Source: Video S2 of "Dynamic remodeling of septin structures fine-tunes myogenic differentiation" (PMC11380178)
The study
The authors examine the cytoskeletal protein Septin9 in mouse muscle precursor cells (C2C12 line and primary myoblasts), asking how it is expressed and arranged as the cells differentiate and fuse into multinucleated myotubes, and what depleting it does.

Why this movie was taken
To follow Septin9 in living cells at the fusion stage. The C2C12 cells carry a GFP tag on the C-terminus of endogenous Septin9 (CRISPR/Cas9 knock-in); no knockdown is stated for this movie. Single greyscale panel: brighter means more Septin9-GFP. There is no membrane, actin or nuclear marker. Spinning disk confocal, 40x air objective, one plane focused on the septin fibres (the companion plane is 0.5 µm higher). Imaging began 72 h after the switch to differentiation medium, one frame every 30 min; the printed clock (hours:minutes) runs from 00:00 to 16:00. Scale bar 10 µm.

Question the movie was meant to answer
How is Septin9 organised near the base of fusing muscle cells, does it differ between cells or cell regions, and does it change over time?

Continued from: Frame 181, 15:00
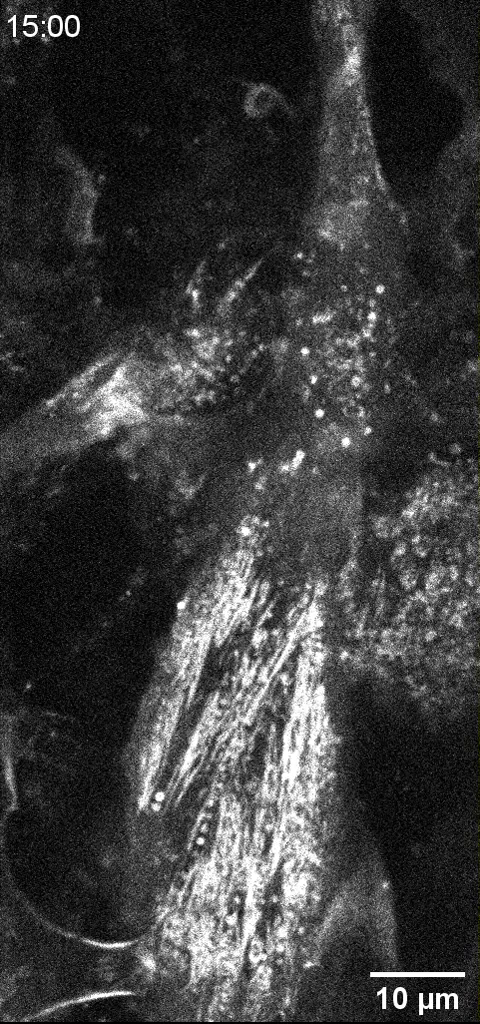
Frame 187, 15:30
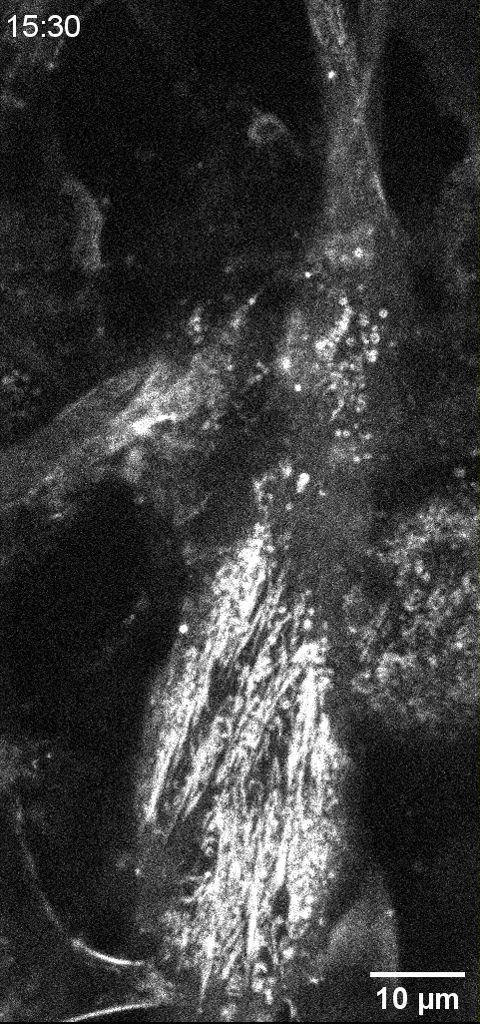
The merged cell keeps its lengthwise Septin9 framework while remodelling the pieces between the bundles. The long bundles on both margins and the oblique ones between them are still recognisable, so the bundled state has now lasted at least half an hour, but more rings and curved segments, about 1 µm across, sit among them. Short filaments may be curling where they are not held on a straight support such as actin, though vesicle coats would look similar. The outer tract extends about 4 µm further toward the neck while its lower tip follows by only about 1 µm, so growth at one end probably exceeds sliding. Along the margin facing the adjacent cell, the array's upper end stays within about 1 µm of its earlier place.

In the upper region, scattered puncta resolve into a tight group of rings and curved chains, and the taper's base narrows. Its far end now appears as two converging strands, perhaps two processes in contact.

The adjacent cell's rings become a coarser curly mesh, and the side cell's fan condenses into a short, bright bundle. The lower process keeps both Septin9-lined edges, supporting a persistent contact without evidence of fusion. The row of three nucleus-shaped ovals remains in the companion plane.

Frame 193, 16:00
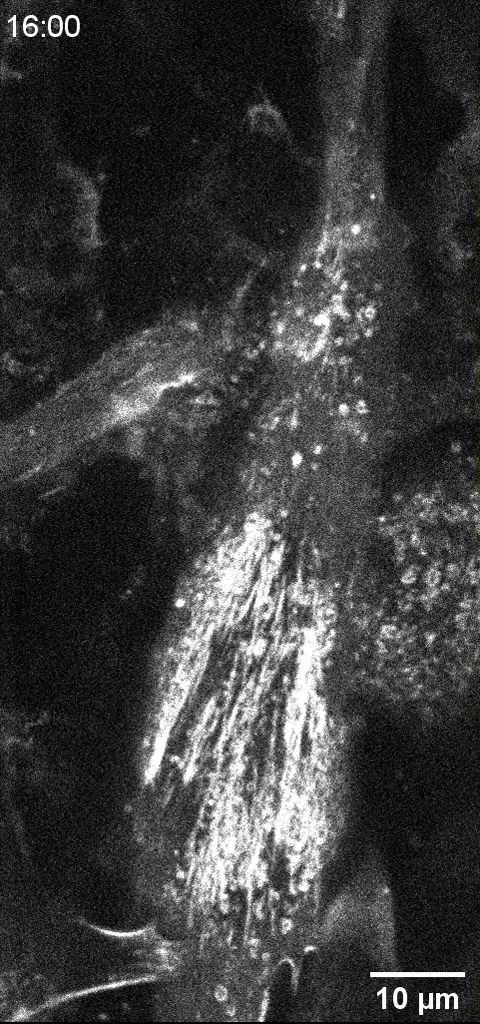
The merged cell consolidates its Septin9 framework into sharper lengthwise bundles while losing it from the lower end. Dense fibres there withdraw about 4 µm, leaving thin fibre ends, separate rings over 1 µm wide and smooth signal. The outer bundle's tip moves toward the neck by only about 1 µm, continuing a slow retreat since 14:00, and the lower contact stays in place. Local disassembly therefore probably explains the loss better than sliding or contraction of the whole array. The lower process keeps both concave Septin9-lined edges, as expected of a tensed contact.

Toward the neck, puncta and rings spread to the taper's base through smooth, continuous cytoplasm. The taper's two strands give way to one column about 6 µm wide, making my two-process reading less secure; fusion or a focus change could explain this.

The adjacent cell's curly mesh resolves into separate rings, some nearly 2 µm wide, while the side cell regains lengthwise fibres. The companion plane still shows three nucleus-shaped ovals above the array, supporting a multinucleate cell. After 16 h, Septin9 remains organised cell by cell and regionally, without a fixed endpoint.

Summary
Septin9 forms filaments that can bundle into fibres, probably along actin and the inner membrane, and that coexist with rings, meshes and a smooth, presumably soluble pool. Neighbouring differentiating cells began in different assembly states (00:00). One cell blebbed and rounded up by 03:30, then probably fused with the cell carrying the dense fibre array (03:30 to 05:30). Smooth signal evened out first, then the two assemblies joined into one band. The array's fibres lay crosswise from the start and stayed so in most of the band until 07:30. As the merged cell elongated they turned lengthwise (mostly by 08:30, complete by 09:30), consistent with a young myotube aligning its cortex with its axis. No endpoint followed: the inner upper array cleared between 11:00 and 12:30 while a marginal bundle persisted, two tracts stood apart by 13:00, assembly spread across the cell at 14:00, and meshwork and bundles alternated until 16:00. The companion plane 0.5 µm higher shows three nucleus-shaped ovals above this array from 15:00, supporting a multinucleate cell. The adjacent cell cycled through rings, puncta, mesh and short fibres. Other cells carried Septin9 along concave free edges, probably contractile. Fusion at the neck remained unproven.

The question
The movie answers this partly. Near the base, Septin9 forms fibres, meshes, rings, puncta, edge-lining arcs and smooth signal. It clearly differs between cells: at 07:30 a ladder lies beside a smooth tapered neighbour, and at 16:00 bundles lie beside a ring-filled cell. It also differs within a cell: at 14:30 a fibre array gives way to smooth cytoplasm with puncta toward the neck. It clearly changes over time, from short crosswise fibres (00:00, 07:30) to long lengthwise bundles (11:30, 16:00), often within 30 minutes. What remains unclear is whether fusion drives these changes, because membranes and nuclei are unlabelled and one plane cannot exclude focus shifts. The whole field also jumps by 2 to 3 µm between some time points, so only larger or relative movements are informative.

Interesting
1. Septin9 fibres stayed crosswise for over seven hours, then turned lengthwise from the ends of the band toward its middle (07:00 to 09:30). They may follow tension as the cell elongates. The reorientation is clear; the cause is a guess. Test: co-image actin at one-minute intervals, add low-dose blebbistatin, and photobleach stripes to separate rotation from rebuilding.

2. Rings and fibres alternated in the adjacent cell and coexisted inside the array (14:00 to 16:00). Rings may be filaments released from straight supports, or coats on vesicles. Many are 1 to 2 µm wide, larger than the roughly 0.7 µm typical of septin rings in other cells (PMC10009165), which leans toward coats. Coexistence is certain; direct conversion is only moderately likely. Test: super-resolution imaging with membrane and endosome markers, and mild actin depolymerisation.

3. Septin9 assemblies kept sharp boundaries within cytoplasm that looks continuous, even after the probable fusion (04:00 to 05:30, 14:30). Local membrane lipids, actin or nuclei may license assembly, as may Cdc42 and its Borg effectors, which keep septins on stress fibres in other cells (PMC8600141). Regionality is well supported; fusion is probable. Test: mix differently labelled cells, with membrane and nuclear markers, and follow soluble and assembled Septin9 after fusion, with photobleaching.

